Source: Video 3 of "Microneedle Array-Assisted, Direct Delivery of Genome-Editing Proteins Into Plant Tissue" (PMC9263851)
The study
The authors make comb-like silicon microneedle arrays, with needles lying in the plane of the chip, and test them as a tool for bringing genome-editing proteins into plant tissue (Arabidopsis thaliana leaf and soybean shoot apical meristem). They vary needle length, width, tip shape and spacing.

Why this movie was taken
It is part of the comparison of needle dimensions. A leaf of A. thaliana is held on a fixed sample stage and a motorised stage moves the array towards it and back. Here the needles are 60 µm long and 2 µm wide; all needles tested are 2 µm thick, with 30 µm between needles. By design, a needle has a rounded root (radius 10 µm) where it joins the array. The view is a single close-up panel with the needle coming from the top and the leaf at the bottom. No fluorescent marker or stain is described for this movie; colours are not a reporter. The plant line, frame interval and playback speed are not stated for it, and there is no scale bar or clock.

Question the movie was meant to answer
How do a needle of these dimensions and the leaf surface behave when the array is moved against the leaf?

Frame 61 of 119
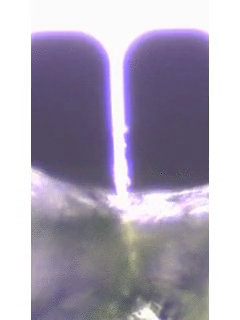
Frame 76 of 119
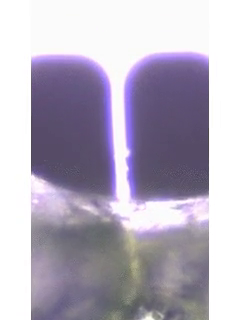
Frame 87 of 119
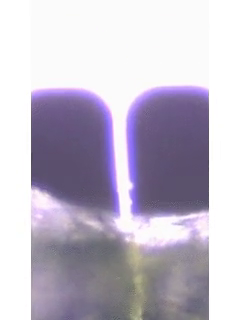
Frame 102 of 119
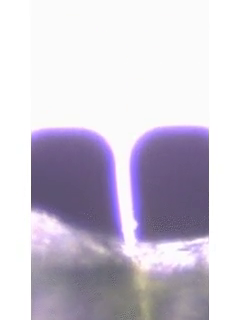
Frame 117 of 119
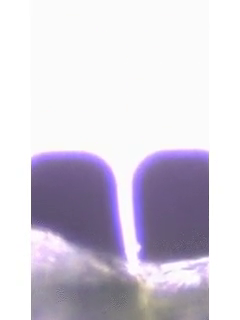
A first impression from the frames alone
The leaf becomes progressively locked to the needle after the recoil. Seen: after the recoil the surface follows only about a third of the needle's advance, then about half, two-thirds and five-sixths, and almost all of it in the last two frames. The rise continues after the needle's advance per frame drops back, so faster pushing alone does not explain it. Inference: wall and mesophyll may grip a growing length of shaft, the tip may meet firmer tissue such as a vein or the opposite epidermis, or the shaft's rough part may catch. Usable depth would then be limited by leaf compliance rather than by needle length, since the root never reaches the visible leaf.

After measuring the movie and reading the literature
Leaf increasingly moves with the advancing needle array
In one movie of one needle, the leaf first lets the needle slide in after it breaks through, and is then pushed along more and more with it, so that at the end more than four fifths of the array's movement shifts the leaf while about 40% of the needle is still outside.

The claim concerns one needle in one movie, and its cause was not tested: there is no force record, no withdrawal and no rigidly backed leaf, and neither other movie can repeat it.

When the needle breaks through near frame 50, the dimple springs back and the shaft slides in. Does the leaf then become locked to it? The motion is real. The leaf edge first follows 0.2-0.3 of the base's advance, then 0.4-0.6, then 0.64 at frames 97-103 and 0.82-0.86 at the end. It rises in 6 of 9 steps near the shaft and 8 of 9 far away. The last part occurs at constant stage speed, and no speed effect is found. Tissue texture gives the same curve, 0.36 to 0.84-0.88. Near-complete coupling in the last two frames rests on three points and is too strong. At frames 74-76 the leaf stops and slightly reverses while the array moves on: a second, small slip.

The reading as a grip by this shaft is partly supported. The tissue in view moves largely as a block, and the surface beside the shaft leads the far surface in only 5 of 13 windows on either side. Against this, the right side shows a local lead at frames 107-117, the dimple regrows by 2-3 px, and late shallow tissue moves slightly more than middle tissue. I favour re-loading of leaf and mount by several needles, since others should lie at or beyond the borders of the view. They are inferred, not seen. Contact between the array root and the leaf outside the view remains a serious rival: the edge rises to the left, and Video 1 shows such uneven contact. Friction and tip resistance cannot be separated.

In Video 1 deep tissue hardly moves and withdrawal gives no clear outward drag, but the needles are thinner, many break and the resolution is poor. In Video 2 the needle buckles.

The legend says complete insertion, yet the last frame leaves about 24 of 60 µm outside; the hidden 36 µm is an upper limit on depth. The paper plots no displacement and notes only whole-tissue indentation at 10 µm pitch. Dimpling, rebound and later friction are known from brain insertion, and growing friction with tissue drag from needle mechanics. What remains new is one leaf's measured curve. It is mainly a caution about depth; force recording through withdrawal, with free and backed leaves in a wider view, would test it.

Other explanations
1) Array root or another part of the array touching the leaf outside the view (about 25%). For: the edge rises to the left and, if the slope stays straight, meets the base about 45 µm beyond the frame; L40 (0.85) leads L60-L90 (0.70-0.76) at 114-119; in Video 1 the root touches the leaf in places while shafts stay exposed elsewhere. Against: the right edge is at least as coupled (0.90). Contact is not visible; not testable here.

2) Friction on this one shaft, growing with buried length (about 12%). For: coupling tracks depth (0.0096±0.0009 per px); small dimple regrowth; R160 lead at 107-117. Against: coupling tracks stage advance equally well (rms 0.231 against 0.239); the left near-shaft surface lags. Video 1 withdrawal gives no clear outward drag: edge at x=30 moves 671 to 668 px and stays; at x=227 it moves 667 to 651 px with one reading of 644 at frame 817, which the other edge measure (659-661 there) does not show. This test is weak because those needles are thinner and many are broken.

3) Tip meeting a vein or the opposite epidermis (about 5%). The tip is hidden, so untested.

4) Rough part of the shaft catching (under 3%). Coupling changes gradually, but bump entry was not timed formally against it.

5) Speed, camera pan or tracking artefact: rejected.

6) Needle bending: tilt grows by several degrees; the shortening is about 1% and cannot explain leaf motion.

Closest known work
Nearest: PMC8323825 (opened, passages): microwires into rat brain; dimpling, rupture, tissue rebound, then a flat or slightly rising force from friction, cutting and clamping, and possible negative force on retraction. Same sequence; different tissue, and force measured.

PMC4611026 (opened, passages): states that friction's influence grows with insertion depth while cutting stays constant, and that tissue is dragged along. Same principle; 4 mm needle in gelatine.

PMC8006208 (opened, passages): microneedle review; insertion force as a sum of bending, indentation, cutting, buckling and friction; tissue elasticity resists entry. Skin, not leaf.

PMC7356013 (not opened; abstract): incomplete insertion from skin stiffness and elasticity.

PMC9263851 (source, opened): whole-tissue indentation at 10 µm pitch.

Left as new: only the measured leaf follow-through (0.2 to about 0.85) with a second slip, for one needle in one Arabidopsis leaf. Searches on plant insertion mechanics found no such measurement, but they cover only titles and abstracts of open papers.

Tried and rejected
Rejected: dependence on stage speed; edge-threshold artefact; camera pan (steady base speed); motion of the edge only (tissue moves too). Column 145 fails after frame 107 because the shaft crosses it, and was not used late.

Video 2 as a pressed-without-entry control: tip sinks 21 px for 72 px of base travel, with coupling falling as the shaft buckles; the tip meets the image border and texture tracking fails, so invalid. Video 1 as a withdrawal test: too coarse, thinner needles, many broken; some edge readings there are artefacts of needles crossing the window.

A grip by this shaft alone is not excluded, only less favoured: the dimple regrows slightly and one side shows a late local lead.

